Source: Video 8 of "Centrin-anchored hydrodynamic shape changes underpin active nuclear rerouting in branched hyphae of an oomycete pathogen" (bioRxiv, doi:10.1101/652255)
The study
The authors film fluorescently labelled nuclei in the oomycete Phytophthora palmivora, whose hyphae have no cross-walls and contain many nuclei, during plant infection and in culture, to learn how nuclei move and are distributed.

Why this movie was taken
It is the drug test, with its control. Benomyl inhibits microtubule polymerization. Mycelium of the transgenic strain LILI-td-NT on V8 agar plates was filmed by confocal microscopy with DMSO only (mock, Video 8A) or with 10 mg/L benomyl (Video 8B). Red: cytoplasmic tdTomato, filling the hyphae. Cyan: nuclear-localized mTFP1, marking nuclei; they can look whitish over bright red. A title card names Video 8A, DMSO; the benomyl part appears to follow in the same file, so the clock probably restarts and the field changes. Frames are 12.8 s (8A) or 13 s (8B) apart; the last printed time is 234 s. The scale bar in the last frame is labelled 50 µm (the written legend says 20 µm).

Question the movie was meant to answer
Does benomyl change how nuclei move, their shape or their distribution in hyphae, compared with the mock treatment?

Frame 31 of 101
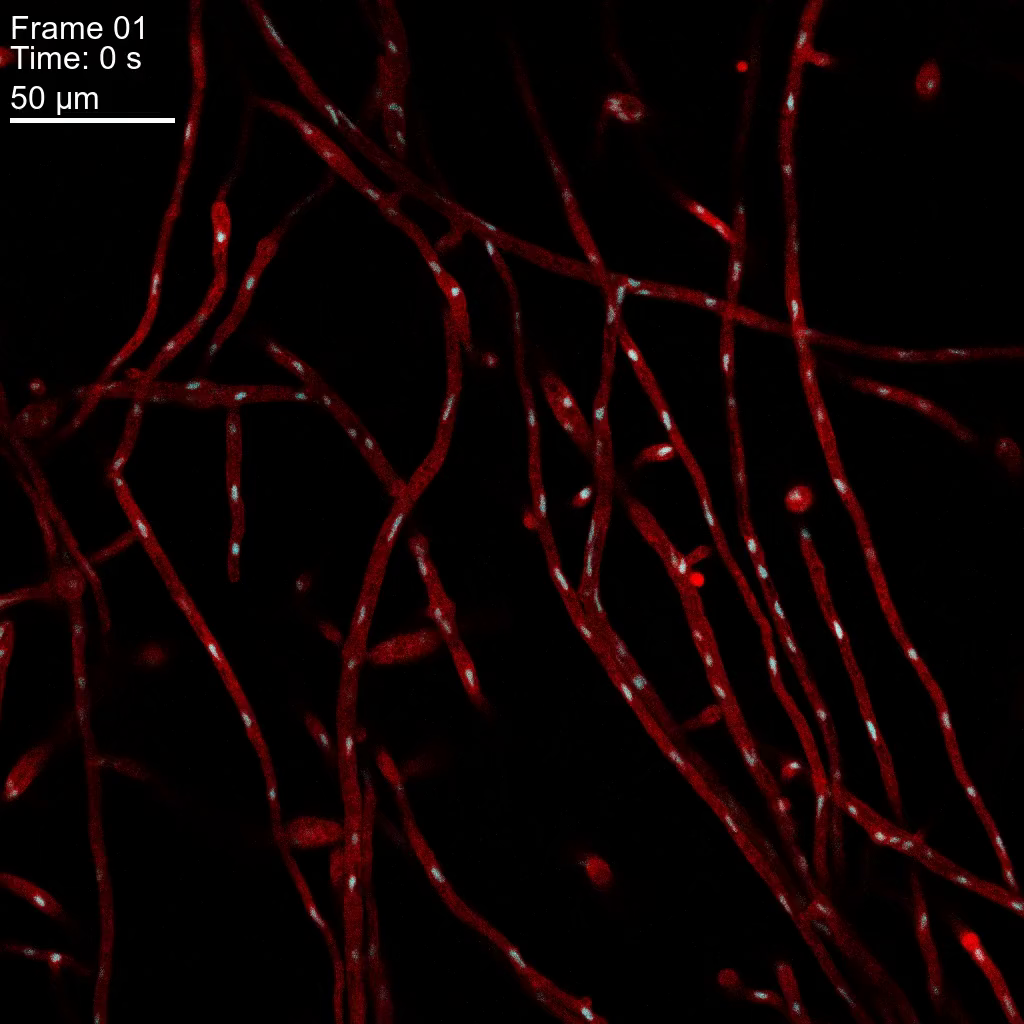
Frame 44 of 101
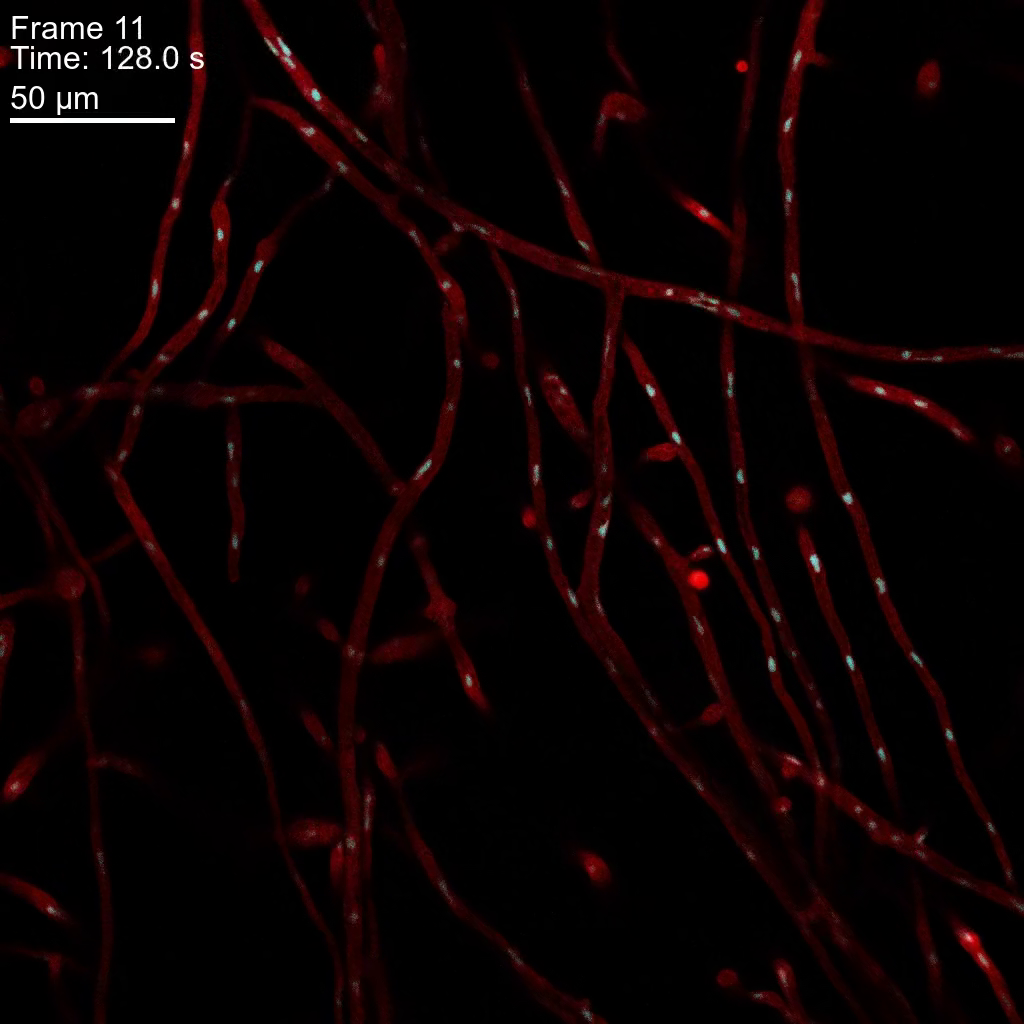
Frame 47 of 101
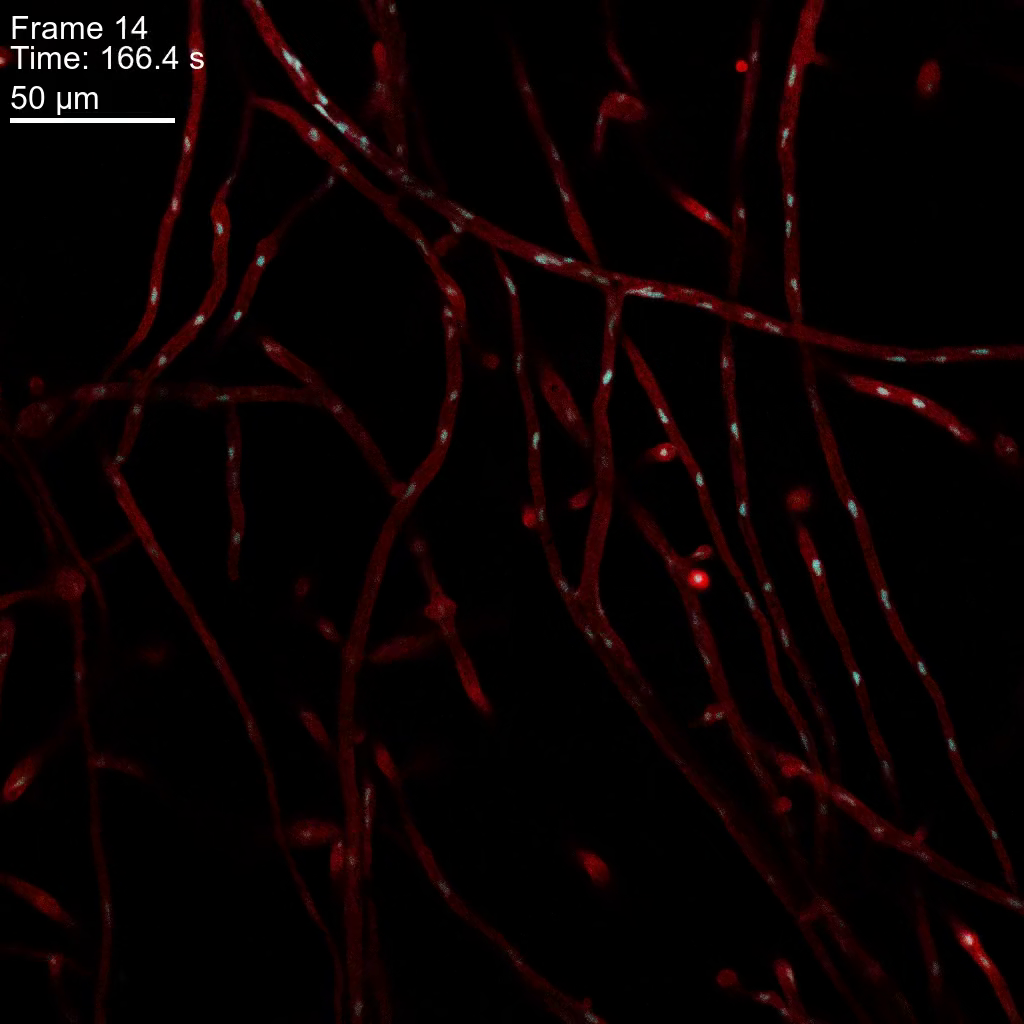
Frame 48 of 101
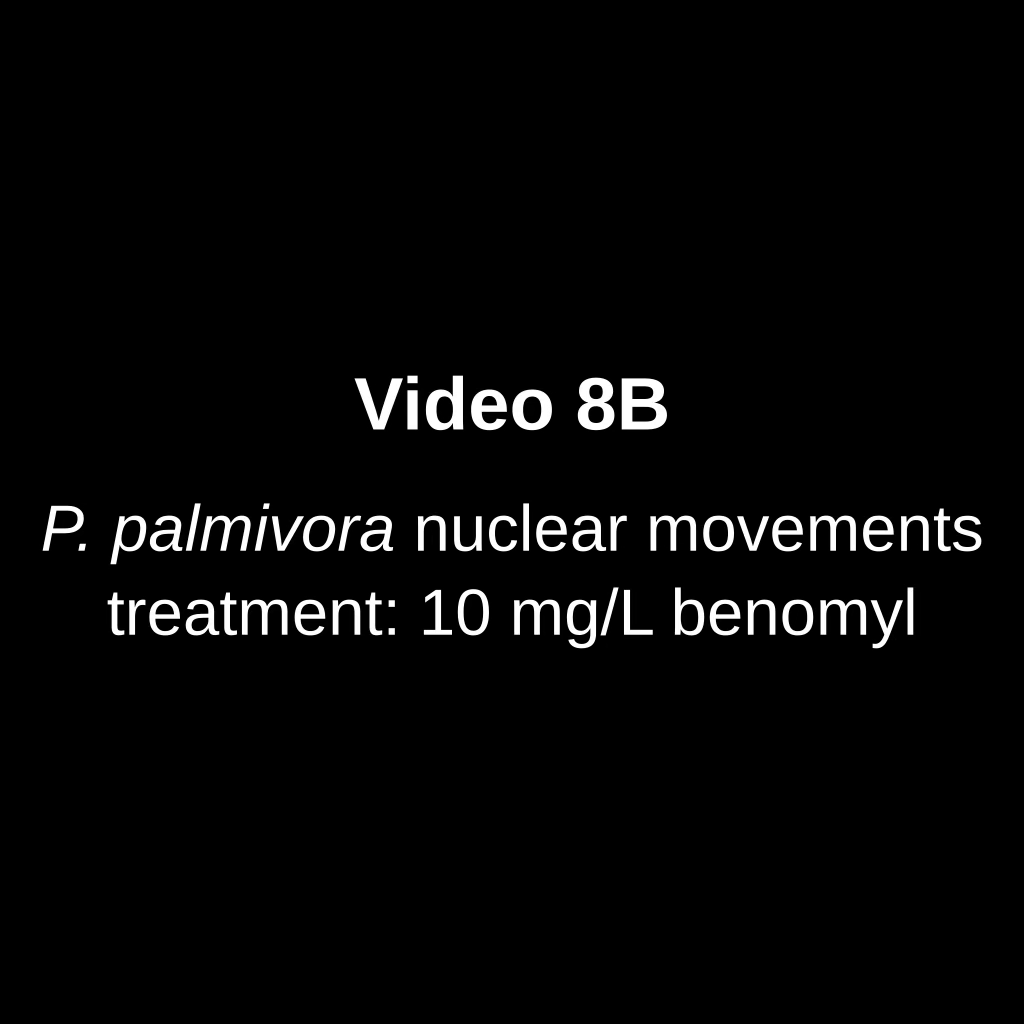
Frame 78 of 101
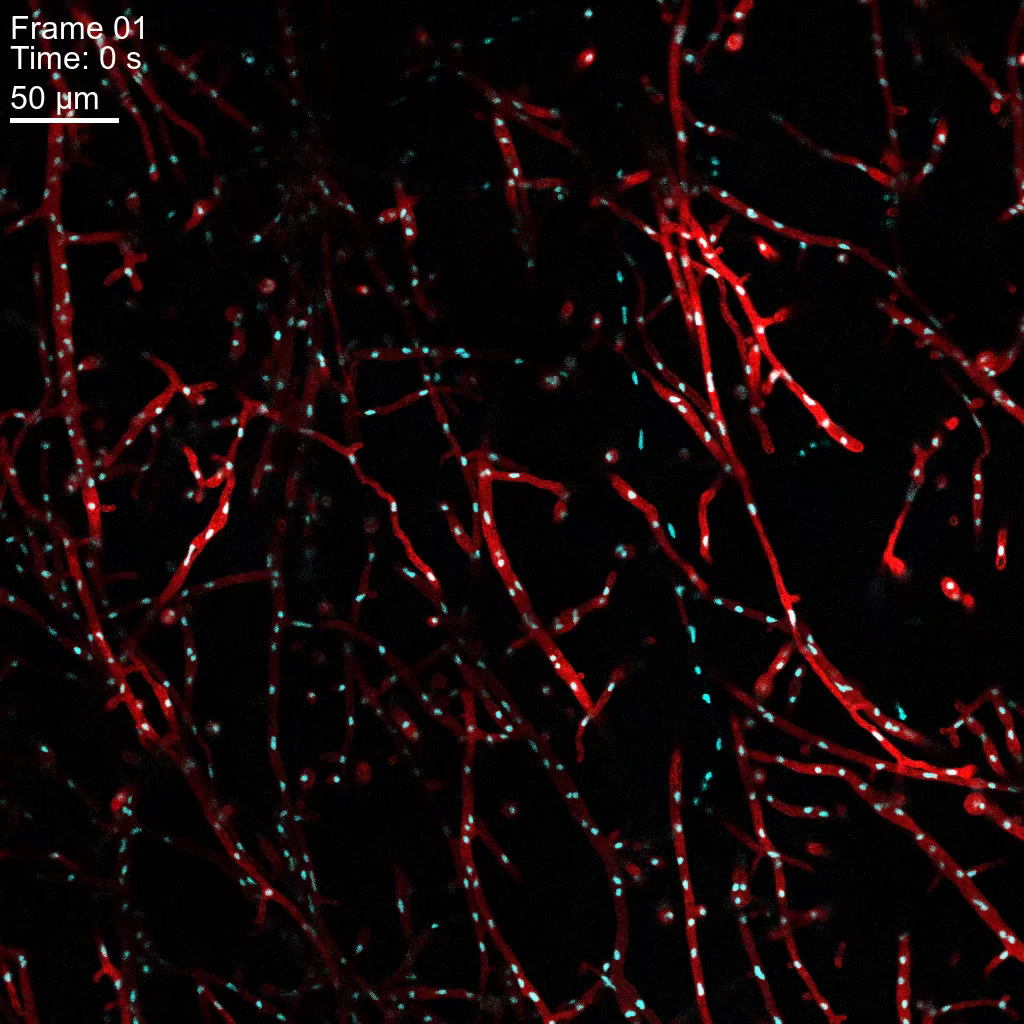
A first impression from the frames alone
Stretched and compact nuclei travel in opposite directions inside one hyphal tube. Seen: a tangle of stretched nuclei beyond the junction runs back toward it by roughly 20 µm in about 50 s, at the end with a thin tip leading, while compact nuclei close by appear to move the other way. Known: a single pressure-driven flow carries everything in a cross-section the same way. Inference: the stretched nuclei are probably pulled against, or independently of, the cytoplasm that carries the compact ones, so one tube may use two transport modes at once, with nuclear shape showing which mode applies. Two tubes stacked in depth, or mistaken identities at 12.8 s per frame, remain possible.

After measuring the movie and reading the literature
One stretched knot moves against one rounder nucleus
In one untreated hypha of a plant pathogen, a knot of stretched nuclei moved back toward a branch point while one rounder nucleus in the same tube moved away for about 26 seconds, a behaviour the source paper already describes for single nuclei.

Phytophthora hyphae are open tubes carrying many nuclei. The test that would settle this claim, the direction of the cytoplasm itself, failed: the red channel gave no dependable shift. What follows is about nuclei only.

In the DMSO control a knot of stretched nuclei lies just beyond a junction with a descending arm. Its centre moves about 18 µm toward the junction between frames 44 and 47 (38.4 s, 0.46 µm/s), thin tip first. Frames 42 and 43 are one time point. One clean rounder nucleus farther out moves the other way over frames 44-46, about 0.3 µm/s for 26 s. A second round object also moves outward earlier, but it is abnormally red and vanishes into the knot. So the opposite motion rests on one group, one clean nucleus and two steps. Automatic matching agrees at some steps and disagrees at others, and the knot breaks up at a higher threshold.

The wider inference, that shape tells which transport mode applies, is not shown here. Among other nuclei in this tube, one elongated nucleus stays put, one lengthens while still moving outward and then turns back, and one elongated nucleus moves toward the junction. This could be more nuclei becoming active, or the flow slowing and turning. The published paper reports no periodic inversion of nuclear flow, but a single local turn remains open.

The setting is compatible with rerouting into a depleted branch: the arm has one detected nucleus in frame 45 and none in frame 46. It was nearly as empty in frames 40 and 41, and dim nuclei are missed, so this is weak. Movie 7 shows two nuclei turning back or into a branch while upstream nuclei advance; these are the paper's own examples. At matched sampling, elongated nuclei are 19-41% of objects in DMSO and 3-7% in benomyl, but the share longer than 6 µm does not differ, and this says nothing about direction.

The phenomenon is in the source paper. It separates passive P-type from active A-type nuclei, says the latter stretch and move against the surrounding flow with the stretched part in front, and shows it in Figures 4, 5 and 7F with a model in Figure 8. Figure 6 gives the benomyl shape count; Figure S7 shows growth only. What I did not find is several stretched nuclei travelling together. With one event, separate responses to the same branch are simpler. This is an example of a reported behaviour.

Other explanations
1. Flow in this segment slows or turns toward the junction at about 140-166 s and drags the group. FOR: 2 nuclei farther out end up moving toward the junction, and flow was not measured. AGAINST: the compact nucleus moves outward at 128-154 s; the published paper says it saw no periodic inversion of mass nuclear flow, which does not rule out one local turn. Probability 0.2.

2. Swapped identities at 12.8 s per frame. FOR: discontinuous tracks left of the junction and in the arm; the group breaks up at a higher threshold; cross-correlation disagrees at some steps. AGAINST: even centroid steps and persisting bright body with thin tip. Probability 0.12.

3. Two tubes stacked in depth. FOR: other hyphae cross here; no z-stack. AGAINST: single red outline with the group inside its walls. Probability 0.03.

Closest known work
10.1101/652255 (source preprint, passages read): same organism, same claim. Left as new: only that several stretched nuclei are seen moving together, in one event.

PMC6775453 (published version, passages opened): same findings; describes active rerouting "of individual nuclei" and reports no periodic inversion of mass nuclear flow. A search for group and cluster terms found nothing on group travel.

PMC13556228 (Podospora, passages opened): extreme nuclear deformation and microtubule-driven movement of male nuclei in a fungus; related, different setting.

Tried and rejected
Cytoplasmic flow from red texture: unusable (compression blocks, static crossing hypha). Blue cross-correlation: agrees with hand tracks at some steps, disagrees at 44>45 (compact) and 46>47 (group). Arm tracking: identities could not be followed. First straightened hypha was offset by a label strip, redone. First benomyl count had unequal sampling, redone matched. Literature: three searches.

